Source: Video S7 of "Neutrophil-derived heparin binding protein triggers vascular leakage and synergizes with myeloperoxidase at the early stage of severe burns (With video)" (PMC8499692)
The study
The authors study vascular leakage early after severe burns, using patient blood, cultured human endothelial cells and burned mice or rats. They ask what proteins released by neutrophils do to blood vessels and to the glycocalyx, the layer coating the vessel lining.

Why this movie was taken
It shows the sham group, for comparison with mice given hypochlorite (HOCl) or hyaluronidase. In the burn model, sham animals are treated with 37°C water instead of boiling water. Vessels of the abdominal wall of a living, anaesthetised C57BL/6 mouse are filmed through a freed skin flap on a Zeiss LSM 900 confocal microscope. Texas Red dextran, injected by tail vein, marks plasma (red-orange). Neutrophils are labelled with biotin anti-mouse Ly-6G and iFluor 647-streptavidin; the green spots are presumably these cells, though the paper does not state the display colour. The vessel colour mixes both dyes. Single panel; the video represents a 40-second shot. Scale bar 50 µm.

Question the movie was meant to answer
How do neutrophils behave inside the blood vessels of a sham mouse?

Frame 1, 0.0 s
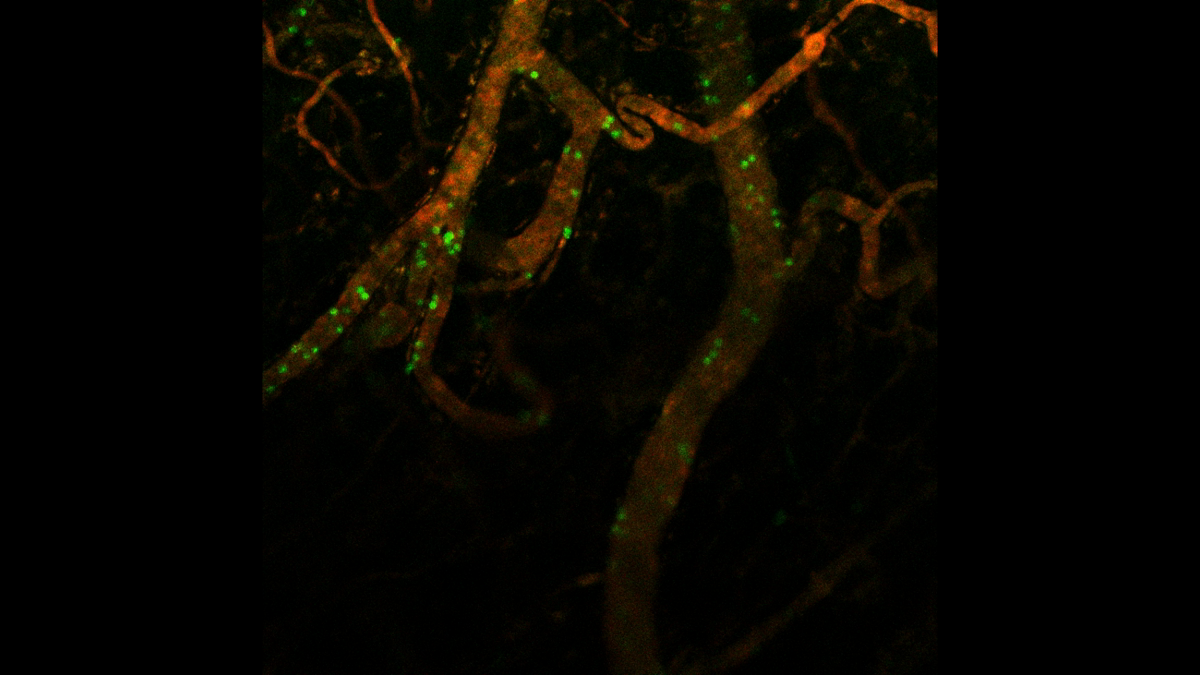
The small vessels of the mouse abdominal wall form a branching network that carries blood and retains plasma behind an endothelium coated with glycocalyx. This hydrated layer of proteoglycans and hyaluronan helps limit leakage and partly shields adhesion molecules such as selectins and ICAM-1 from passing leukocytes. In other intravital work, neutrophils leave the fast stream mainly in venules, where selectins let them roll before integrins arrest them. HOCl, a neutrophil oxidant, and hyaluronidase can both damage the coat; this sham animal gives the baseline for neutrophil behaviour without them.

At this moment the barrier looks largely intact: Texas Red dextran fills the lumens with sharp borders, and the tissue between vessels stays dark. Scattered perivascular flecks may be dextran-loaded macrophages or autofluorescence rather than a diffuse leak. Ly-6G-labelled neutrophils, presumably the bright round spots, lie almost entirely inside vessels, singly or in small groups, with many in the wider, probably venular, segments and at branch points. Some sit near the wall, but others overlie the lumen. Their compact outlines suggest slow movement, since fast cells would smear or be missed during scanning, and preparing the flap can itself provoke rolling. One frame cannot separate rolling, arrest and flow.

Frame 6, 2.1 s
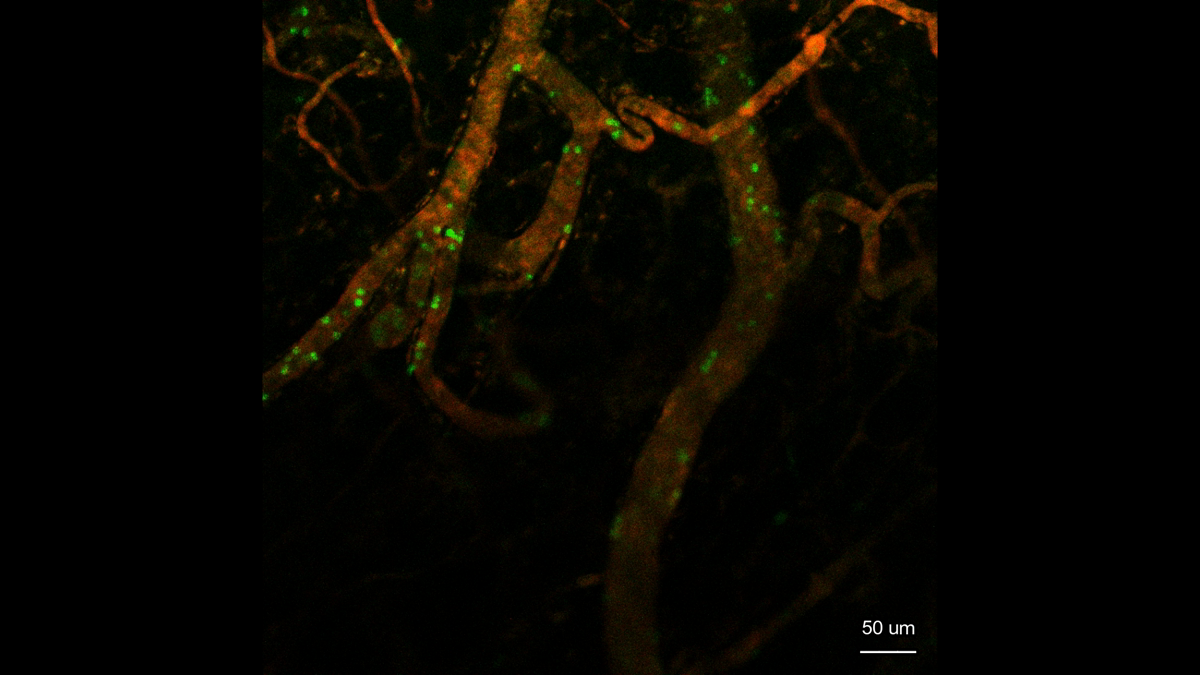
The sham vessels are letting neutrophils creep along the endothelium, which supports the earlier reading of slow movement. In the vessel running away from the crowded junction, several Ly-6G-labelled cells advance together, the leaders by roughly 8-10 µm, about one cell diameter, though one of a touching pair shifts only about 2 µm. The leaders make about 4-5 µm/s if the time labels hold. That is slow rolling: in exteriorized mouse muscle venules, P-selectin rolling averaged about 33 µm/s, with blood at roughly 1,400 µm/s mid-stream (PMC3102115). Such slow rolling often needs partly extended β2 integrins as well as selectins (PMC8417109), and faster rollers would travel too far between images to be matched here.

In the curved side branch, cells seem to head toward the larger trunk. Such converging flow would fit a venule, though matching cells across a single step is uncertain. Neutrophils in the wide neighbouring vessel also appear to shift along its length. Others barely move, including those at the junction, perhaps in brief arrest or very slow rolling where shear is low.

Texas Red dextran still ends sharply at the walls, so there is no visible new leak, and no cell is seen to exit.

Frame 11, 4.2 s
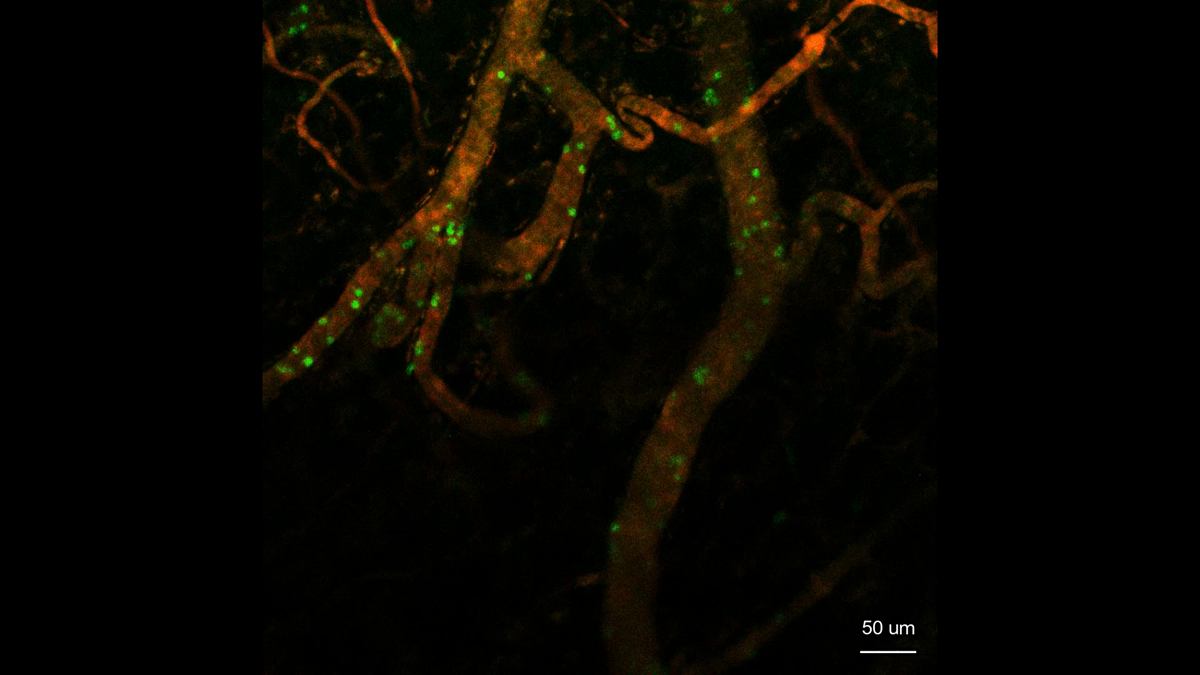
The neutrophils are rolling at different speeds, which strengthens the rolling interpretation: free flow would carry them out of view between these images. In the wide neighbouring venule-like vessel, several Ly-6G-labelled cells appear to move 5-13 µm the same way along its length, while one at the wall scarcely moves. In the vessel leading away from the crowded junction, matched cells advance only about 2-8 µm, so the group is spreading out. Such uneven rolling probably reflects variation in selectin bond turnover and local shear.

In the curved side branch, two cells seem to move about 13-15 µm toward the fork, and the cell at the fork appears to enter the limb leading to the junction. This supports a converging venular route. The junction cluster shifts slightly but stays put, and cells in the narrow looping branch hold position, so some may be arrested or in slow flow.

Texas Red dextran remains confined, and no neutrophil visibly crosses the wall.

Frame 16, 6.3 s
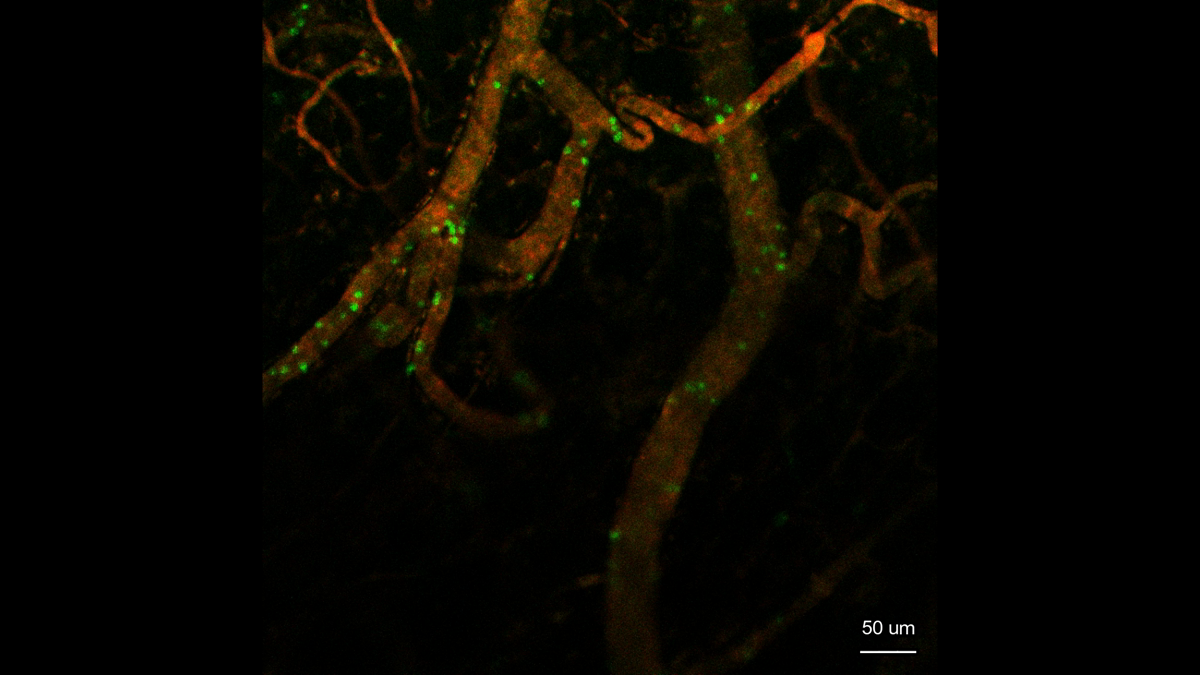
The neutrophils keep rolling along consistent routes, and neighbours in the same stretch of vessel behave differently. In the curved branch, two Ly-6G-labelled cells advance about 8-9 µm toward the fork while one beside them stays put. That contrast argues against tissue drift, and suggests adhesion differs from cell to cell or from patch to patch of endothelium, rather than blood flow alone setting the pace. Beyond the fork, a cell moves about 9 µm down the trunk toward the junction, extending the converging, probably venular, route.

In the wide vessel most matched cells shift about 4-13 µm, and some perhaps 20 µm or more, though crowded cells are hard to pair. The wall cell that scarcely moved before now slips about 6 µm, so it was probably pausing, not firmly arrested. Cells leaving the junction slow to about 1-3 µm/s, while the clusters there and at the mouth of the tight loop hold.

Dextran stays confined, and no neutrophil visibly leaves.

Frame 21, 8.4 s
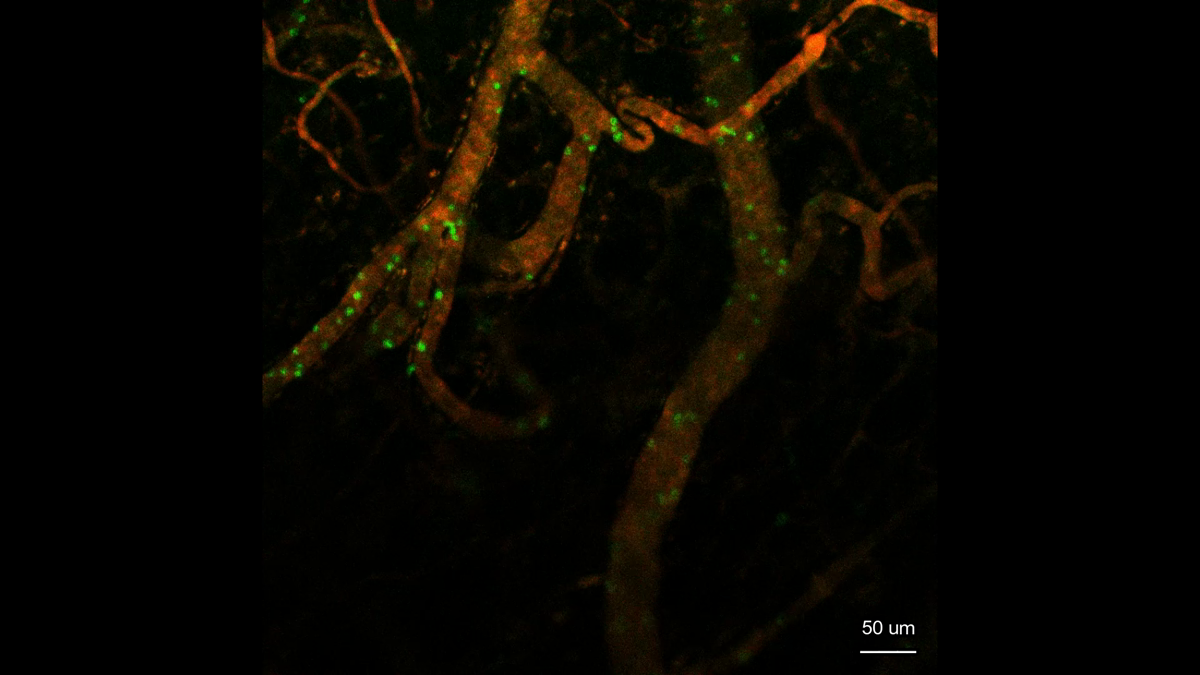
The sham neutrophils keep rolling, and the contrast between moving and held cells is sharpening. In the curved branch, two Ly-6G-labelled cells now cover about 13-15 µm toward the fork, faster than before, while the cell on the opposite wall still has not moved. That cell probably holds through stronger integrin bonds or sits on a stickier patch of endothelium. Another cell advances about 18 µm to the fork itself.

In the wide vessel, some cells, including a pair that seems to travel together, move roughly 20-30 µm, while others near the side-branch mouth stay within about 4 µm. Because pairing is uncertain there, those faster speeds are tentative. Below the junction, most cells creep about 5-8 µm and one perhaps 14 µm, so the slowing noted earlier was brief. The junction cluster and loop cells remain in place, perhaps because flow divides or slows there.

Dextran stays confined, and no neutrophil visibly exits: adhesion here is not accompanied by visible leak.

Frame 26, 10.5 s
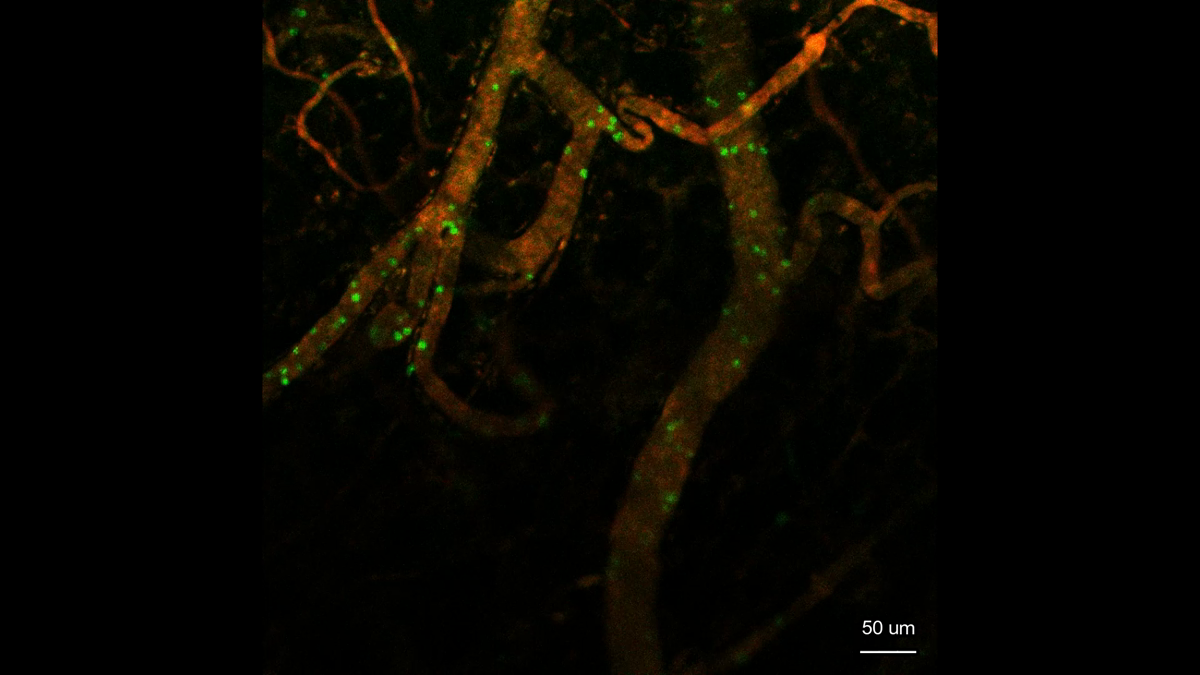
The neutrophils keep rolling in uneven steps, and cells can now be seen passing neighbours that hold. In the trunk, one Ly-6G-labelled cell probably slides about 30 µm along the wall while the cell just upstream shifts only 2-3 µm. Since both share the same stream, the difference probably lies in their bonds: a selectin tether letting go briefly versus firmer, perhaps integrin, attachment. In the curved branch, the held cell stays put again as others pass on to the corner where the branch turns toward the trunk.

At the crowded junction, the cluster hugs the dark notch between the merging limbs, where low shear would favour adhesion. A cell in the looping branch below creeps about 5 µm toward it, which weakens my earlier idea that flow divides here and fits convergence instead. In the wide vessel, cells move roughly 6-20 µm, one perhaps 34 µm, past others that hold.

Dextran remains confined, and no neutrophil visibly exits.

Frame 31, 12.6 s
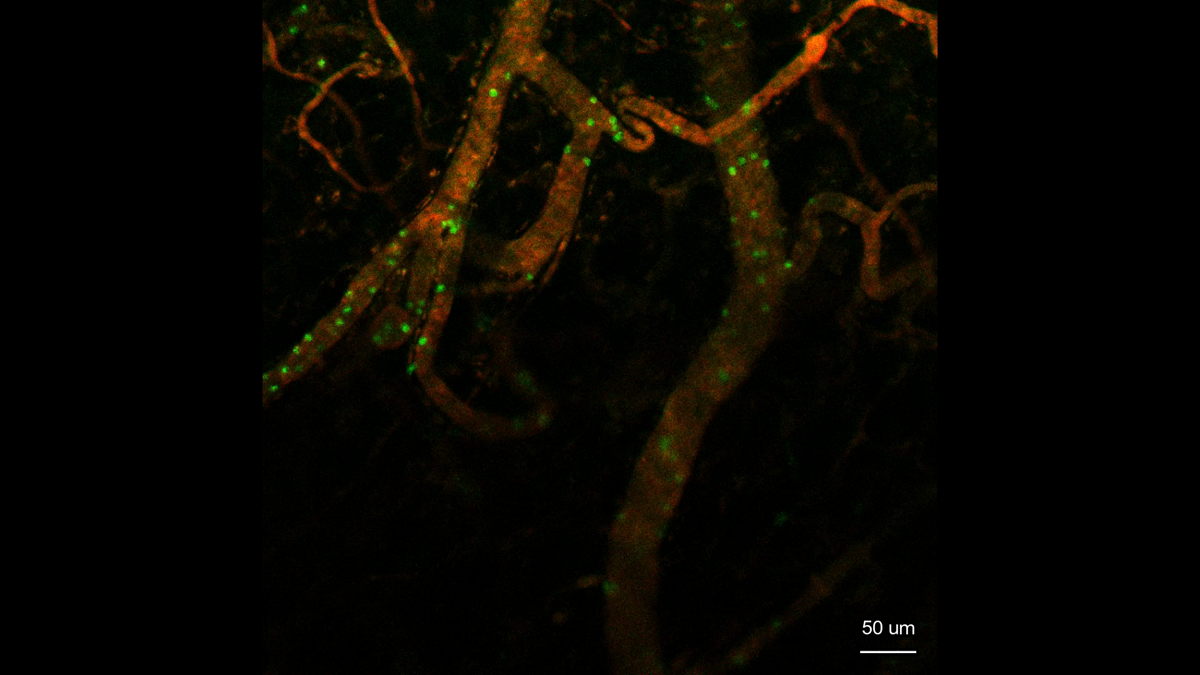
The neutrophils keep rolling, and the wide vessel shows how individually they do it. Four Ly-6G-labelled cells that had lined up across its width are now staggered, having moved about 7-18 µm downstream. Cells with firmer or more numerous selectin bonds would lag, though shear also differs across the vessel. Farther along, several cells shift 4 µm or less, including the one at the side-branch mouth.

In the curved branch, one neutrophil advances about 12 µm toward the corner while the cell on the opposite wall holds again, consistent with firm, probably integrin-based, adhesion. Another, in the segment linking that branch to the trunk, moves on at a similar pace, but a cell at the corner, the cells at the tight loop's mouth and the junction cluster stay attached. Beyond the junction, matched cells move about 8-15 µm.

A bright neutrophil now lies beside the thin looping capillaries, outside any clear lumen, probably having moved about 13 µm from where two of them cross. Transmigration usually takes minutes, so it is more likely inside a poorly filled or out-of-focus capillary. Dextran remains confined.

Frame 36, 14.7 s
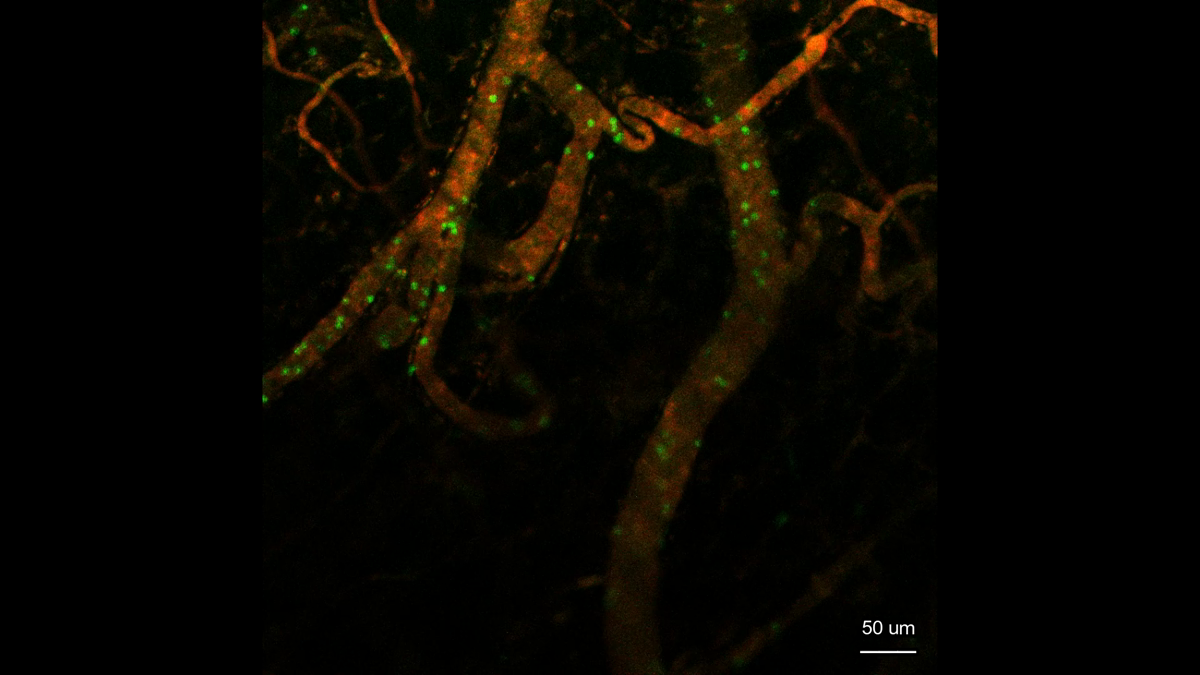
The neutrophils keep rolling, and the bright cell beside the thin capillaries now supports the capillary reading: it moves about 12 µm, around 6 µm/s. Neutrophils crawling through tissue usually cover roughly that distance in a minute, so it is probably carried or rolling inside a poorly filled vessel.

In the wide vessel, the former row of four pulls apart further. The two cells near its wall edges seem to run about 27-33 µm, while the middle two advance only 6-8 µm, though pairing is uncertain. The slower cells are probably held by more, or longer-lived, selectin bonds. The cell that lingered at the side-branch mouth is gone from its spot, so its hold was probably reversible; where it went is unclear.

In the curved branch, one cell creeps about 6 µm toward the corner as its opposite neighbour holds again, and in the segment beyond that corner another moves about 16 µm toward the trunk. The junction and loop-mouth clusters stay attached. Dextran remains confined.

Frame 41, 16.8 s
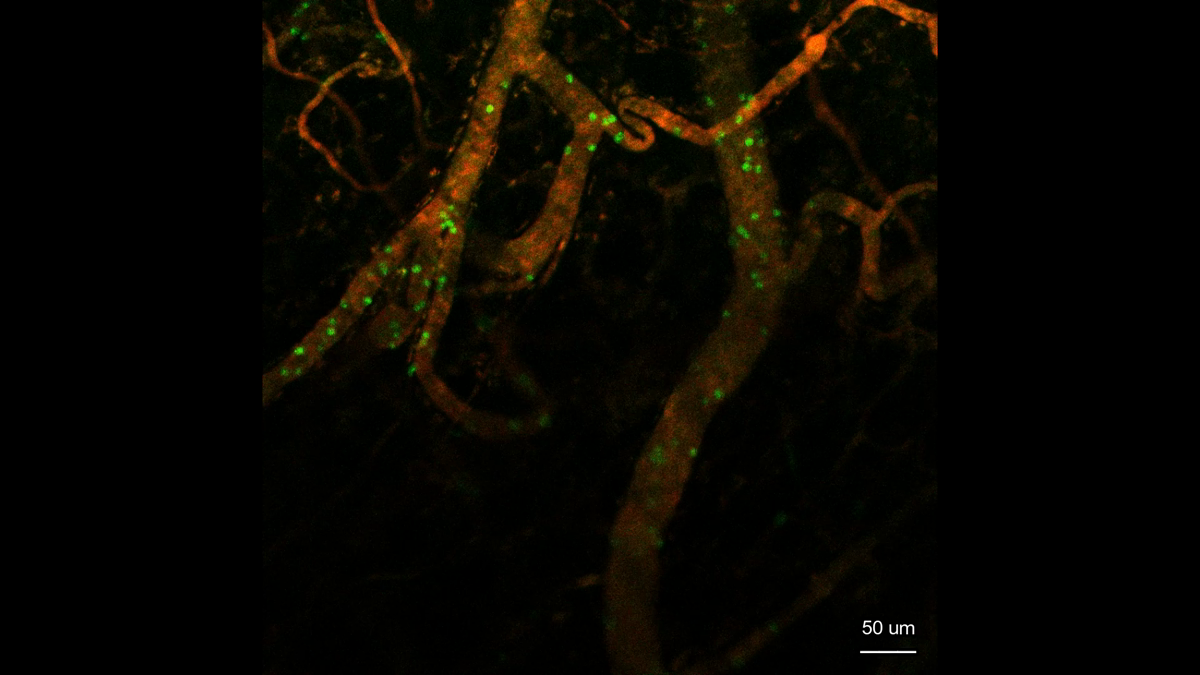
The neutrophils keep rolling, and a group that looked anchored is loosening. At the mouth of the tight loop, two Ly-6G-labelled cells seem to slip about 6-10 µm into the branch while a third holds. Calling that cluster attached was therefore too strong: some cells were probably only pausing on reversible bonds. The wall cell in the curved branch still has not moved, while its opposite neighbour advances about 7 µm, so it remains the better candidate for firm adhesion.

At the junction, a cell from the trunk side appears to roll about 14 µm and close up against the cluster in the notch. In the short limb below, cells move roughly 8-14 µm toward the same point, strengthening the converging, venular reading. Crowding there may thus reflect steady delivery plus slow release, not permanent arrest.

The wide vessel is in a slow phase: about half of its cells near the side branch shift 5 µm or less, mid-lumen as well as at the wall, while others move about 9-20 µm. Dextran stays confined, and no neutrophil visibly exits.

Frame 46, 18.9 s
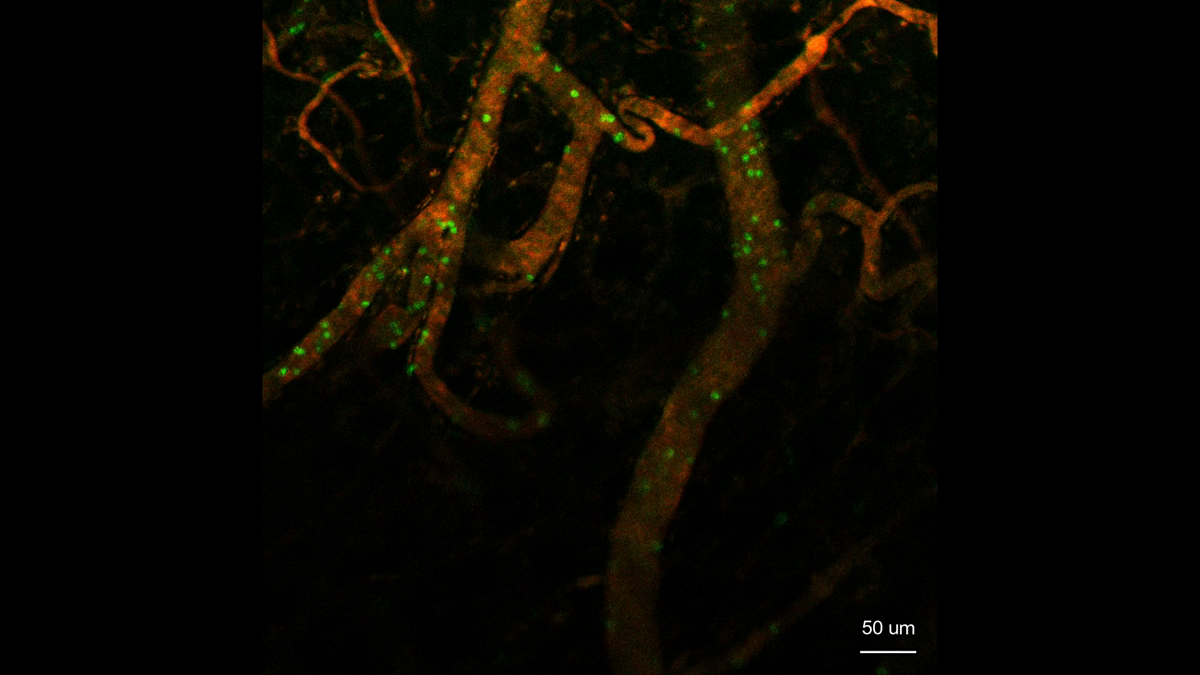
The neutrophils keep rolling on while a few hold, and a long pause ends abruptly. A Ly-6G-labelled cell that came up the curved branch and had waited at its corner has probably run about 25 µm toward the trunk, and another ahead of it advances about 15 µm. Such a slip would follow if the last of several selectin bonds gave way. The three cells at the tight loop's mouth do not follow: the two that had edged into the branch stay together, and the third holds, so their slip was a change of place, not a release. In the curved branch, the long-held wall cell still has not moved, but its opposite neighbour has gone from its spot, which again favours local adhesion over stagnant flow.

Near the junction, two cells in the small vessels below appear to move about 16-19 µm toward the notch, where the cluster remains: delivery continues without visible clearance. In the wide vessel, more cells gather where the brighter side vessels meet or cross it, perhaps a fresh group arriving, while two wall cells farther along shift less than 3 µm.

Dextran stays confined, and no neutrophil visibly exits.

